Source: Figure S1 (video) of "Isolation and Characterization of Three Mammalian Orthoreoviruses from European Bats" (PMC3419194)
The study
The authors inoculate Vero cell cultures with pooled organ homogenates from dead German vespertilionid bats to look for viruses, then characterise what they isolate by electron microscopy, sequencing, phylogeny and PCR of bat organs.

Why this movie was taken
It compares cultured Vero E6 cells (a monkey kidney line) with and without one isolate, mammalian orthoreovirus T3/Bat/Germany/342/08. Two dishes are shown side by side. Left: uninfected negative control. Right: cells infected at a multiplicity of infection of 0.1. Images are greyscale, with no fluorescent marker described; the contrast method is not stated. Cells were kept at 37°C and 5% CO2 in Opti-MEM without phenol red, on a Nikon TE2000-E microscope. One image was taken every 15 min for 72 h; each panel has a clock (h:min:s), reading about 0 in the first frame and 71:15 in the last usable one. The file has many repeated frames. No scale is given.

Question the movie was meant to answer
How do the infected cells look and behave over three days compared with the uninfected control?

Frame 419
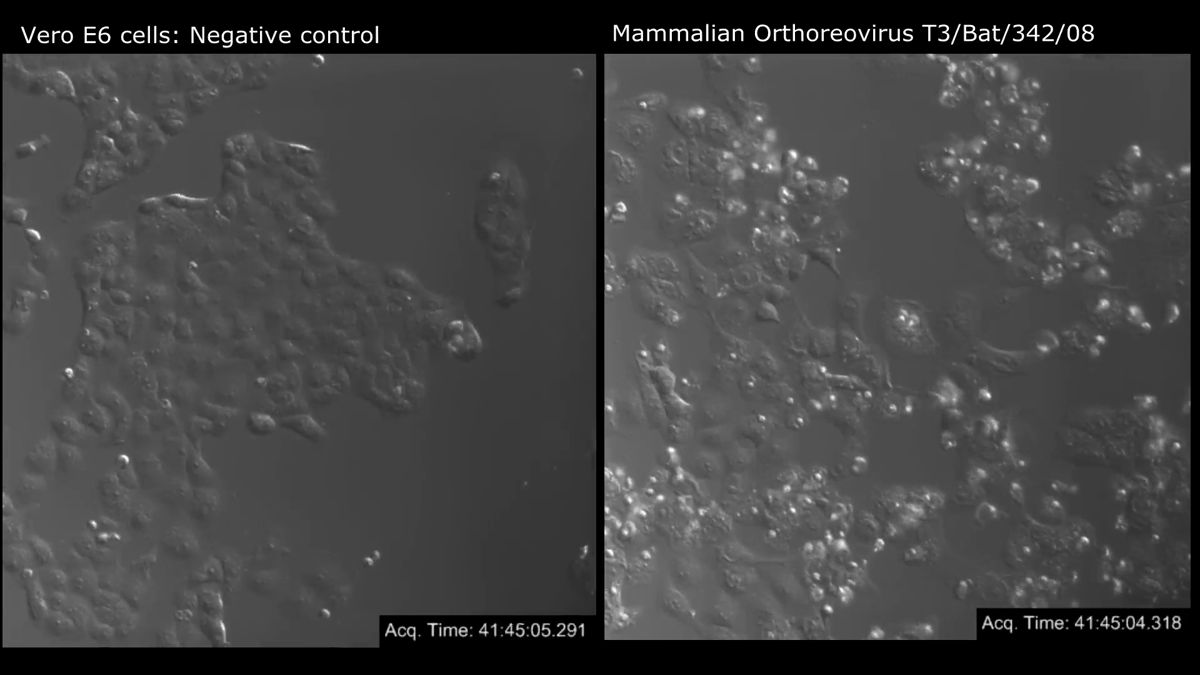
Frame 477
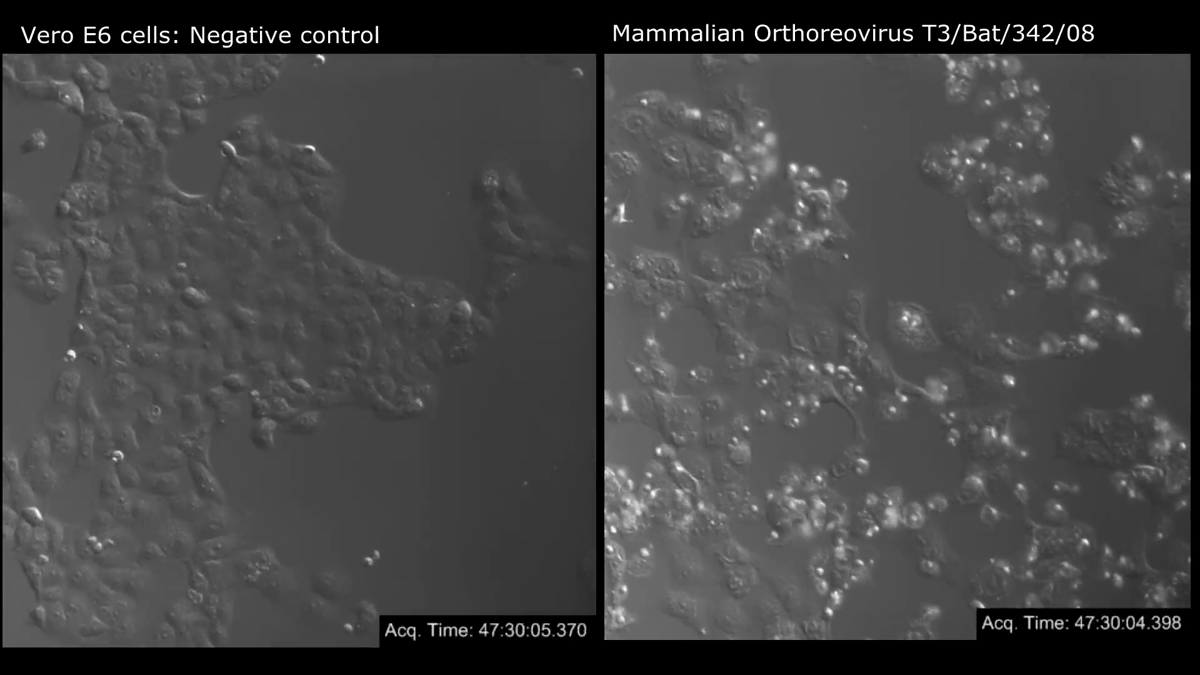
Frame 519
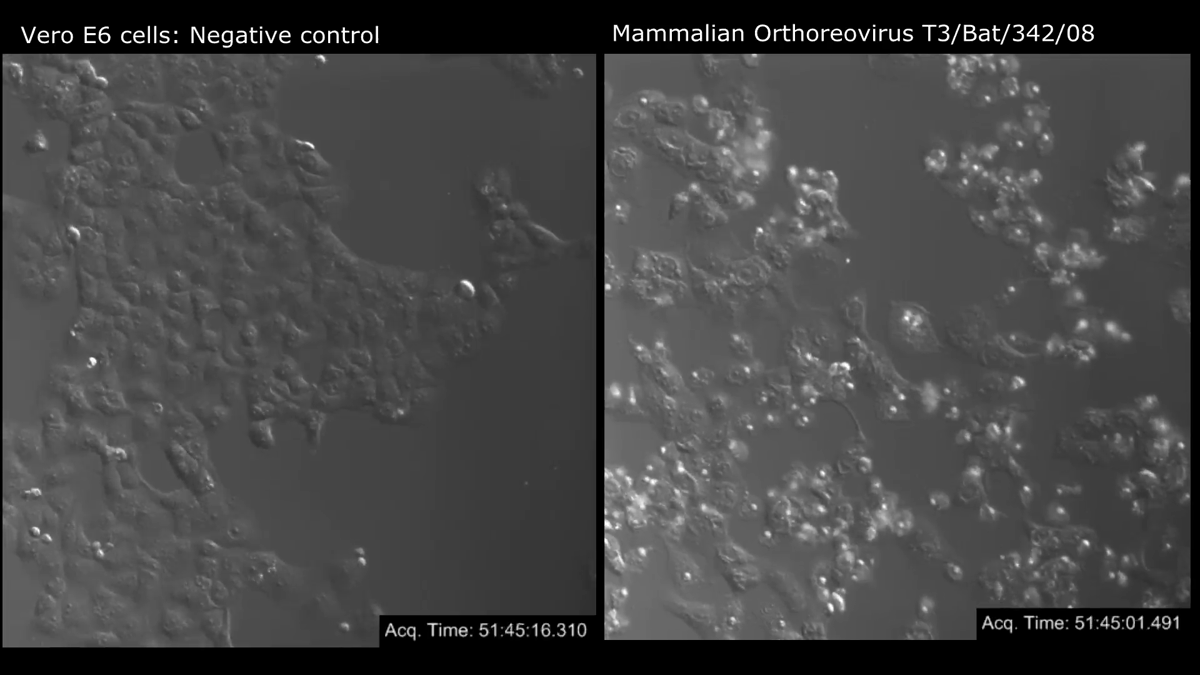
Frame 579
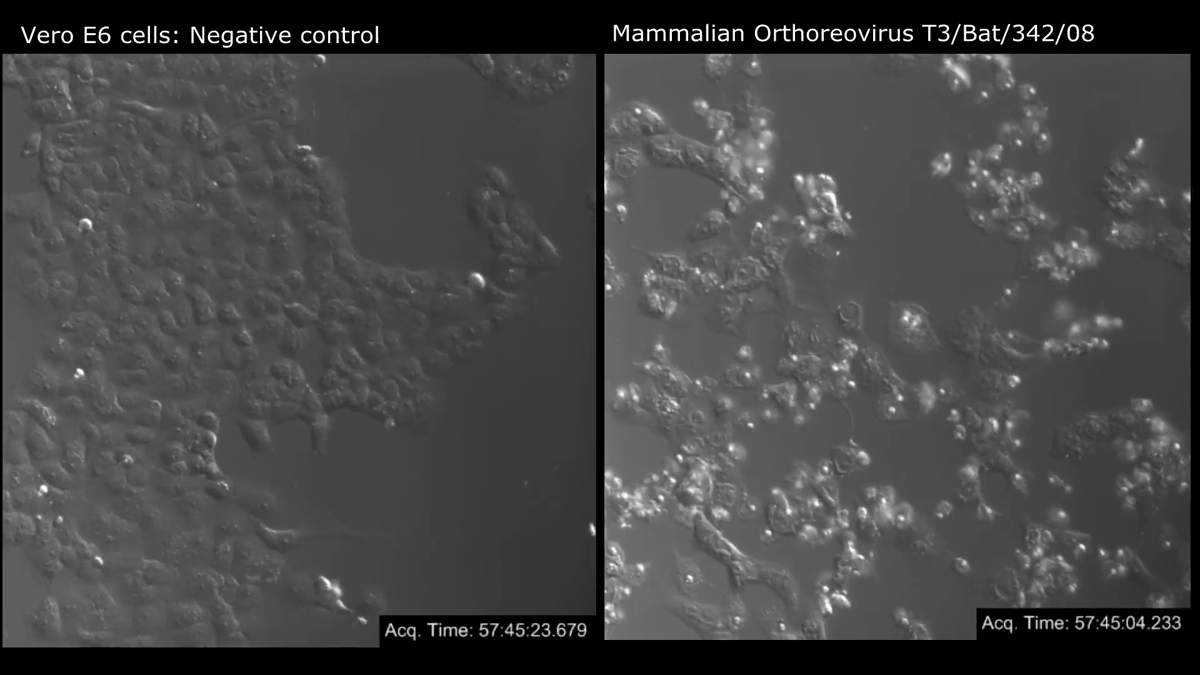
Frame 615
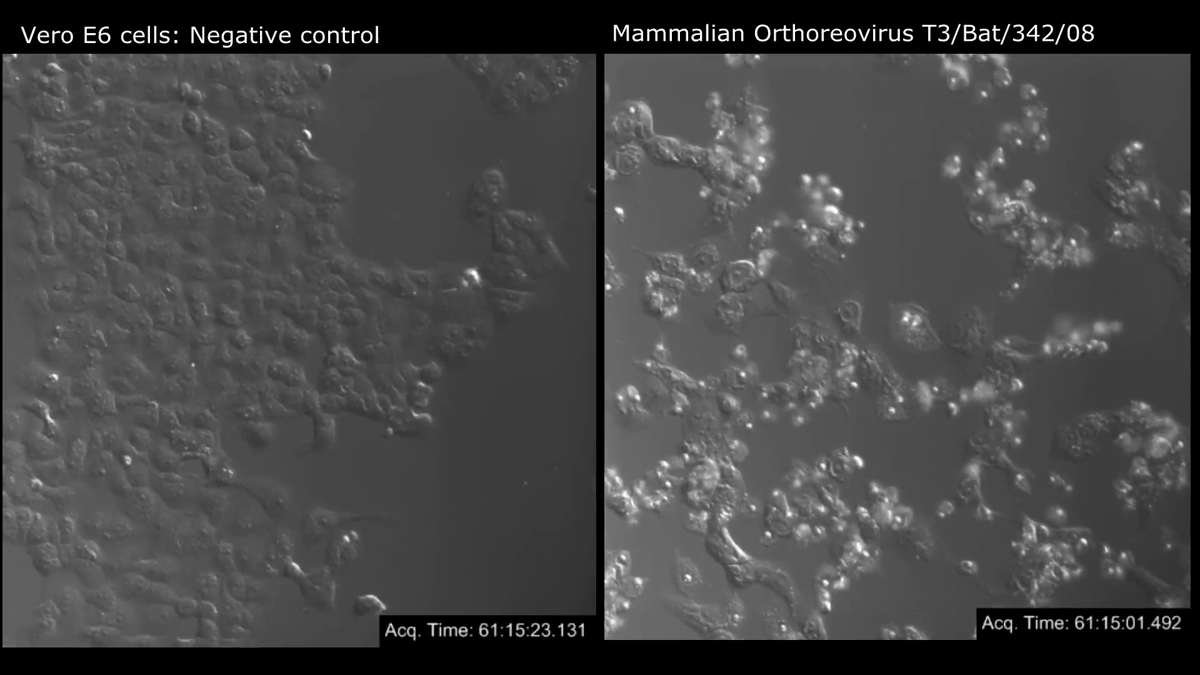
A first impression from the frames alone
One cell's interior collapses within one 15-min interval, then the cell stays almost unchanged and attached for about 34 h. Seen: a flat, low-contrast cell gains a bright granular centre between 37:00 and 37:15. It keeps nearly the same outline, thin skirt and bright spots to 71:15, while neighbours round, bleb and are pulled about. Known: apoptotic cells usually round, bleb and retract, whereas rapid membrane failure can leave a flat corpse with its cytoskeleton still anchored. Inference: this looks more like an abrupt lytic or necroptosis-like death that fixes the cell in place than the rounding death around it. A living but paralysed cell is not excluded.

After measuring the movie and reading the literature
Some infected cells freeze suddenly, still attached
In a reovirus-infected dish, one flat crawling cell turned within a single 15-minute interval into a bright-centred, motionless remnant that stayed attached for the last 34 hours, and three of six other sudden-change cells that were followed also stayed fixed to the end of the movie.

No dye, caspase or viral marker was imaged, so the mechanism is untested, and there is one dish per condition and no second movie.

What is seen is clear. One very flat cell crawls slowly into the gap, carrying two small round bodies. Between 37:00 and 37:15 its centre more than triples in contrast (SD 4.8 to 17.1) while the panel background stays level; the clocks show one real interval. The bright spots continue the tracks of the two bodies already inside, then stop, so nothing landed on the cell. A smooth dark contour appears below it in the same frame and is gone 1-1.75 h later. Reading it as the cell's own blister is inference.

Tracked before the event, the cell's texture matches itself one hour later at a median r of 0.79. Afterwards it is 0.99-1.00 in every sample. "Almost unchanged" is a little strong: the remnant drifts about 5 px, gains core contrast and shrinks about 12%.

It is not a single odd cell. I followed seven sudden-change sites in the infected panel. Four, including this one, switched in one step and stayed rigid to the end, for 22 to 41 h; one lasted 28.5 h but narrowed, and two failed. The same scan also flagged six patches in the control, but none of the five control sites followed stayed rigid; they are living, mostly elongated cells. The sites were picked from scans and by eye, so this is no frequency. Late stillness is also common in infected remains: about a third of textured patches, at most 9% in the control.

Abrupt death is therefore well supported. A primary lytic death is likelier than not, because label-free work describes lytic death as blebbing and rupture in cells that stay adherent, and balloons that are lost at rupture. Fast apoptosis with secondary necrosis is the main rival, since the core looks condensed and reovirus apoptosis is established. Necroptosis is not supported: nothing here bears on it, and T3D variants did not induce it in RIPK3-expressing human tumour lines.

The paper says only that the video shows the developing CPE, and Figure 1 has no such sequence. Reovirus CPE in Vero is described elsewhere as rounding and detachment. The general form of death is known; what is left is its timing and the long-lived flat remnants in this virus and cell line. A membrane-impermeant dye with a caspase reporter at one-minute intervals would settle it.

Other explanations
1. Fast apoptosis with secondary necrosis (about 22%): for, reovirus apoptosis is established and the core looks condensed; against, no rounding or gradual retraction before and a flat skirt after. Needs a caspase reporter; cannot be run.
2. Living but paralysed cell (about 4%): against, 1-h-lag r 0.99-1.00 for 34 h, versus median 0.62-0.84 in control patches. Needs dye; cannot be run.
3. Separate body landing on the cell (about 2%): against, both bright spots continue the tracks of bodies already inside.
4. Focus, lamp, splice or repeated frame (about 2%): against, steady background, sequential clocks, neighbours unchanged across the step.
5. Rupture by a neighbour's pull, as a trigger rather than a kind of death: not testable; a neighbour touches its lower right at the time.

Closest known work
Nearest: PMC6994697 (opened by passages). Same: label-free time lapse in which lytic deaths bleb, swell and rupture while adherent, unlike rounding apoptosis. Differs: drug-treated prostate lines, no virus; the passages read do not follow corpses for a day or more.
PMC10987646 (opened) and PMC9754625 (opened): balloons in lytic death and NINJ1-dependent rupture; macrophages, chemical or toxin triggers.
PMC9179526 (opened): review; reovirus causes apoptosis and, in L929 and macrophages, necroptosis; no single-cell timing in passages read.
PMC9916669 (opened): T3D variants do not induce necroptosis in RIPK3-expressing human tumour lines, against assuming it here.
PMC13398311 (opened): reovirus 3 CPE in Vero from daily looks: rounding, progressive detachment, foci.
PMC8310316 (opened): chromatin condensation then membrane permeabilisation in plaques in Vero with other viruses, imaged every 3-24 h.
PMC3656442 (ID recalled for Berger and Danthi 2013): not available.
Left as new: only the timing and day-long persistence of flat remnants in this virus and cell line.

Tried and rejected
Unregistered correlation made the remnant look changed (r 0.55 late); registration showed mostly drift. One-step contrast events alone do not discriminate: 355 infected, 192 control, mostly cells moving in; with unregistered persistence of at least 6 h, 15 versus 0. The rigidity scan gave 82 overlapping infected patches and also 6 control patches; many infected ones were shifting clusters, and on tracking none of the 5 control sites stayed rigid. My first report said no control patch passed and called the focal cell the longest lasting; both were wrong. Its pre-event range of 0.27-0.92 came from a fixed box often without the cell; tracking replaces it. Sites (459; 138,363) and (417; 168,363) failed, (397; 414,440) narrowed, and the cell at (290,355) changed gradually: none counted. Outline area failed wherever the cell touched others.

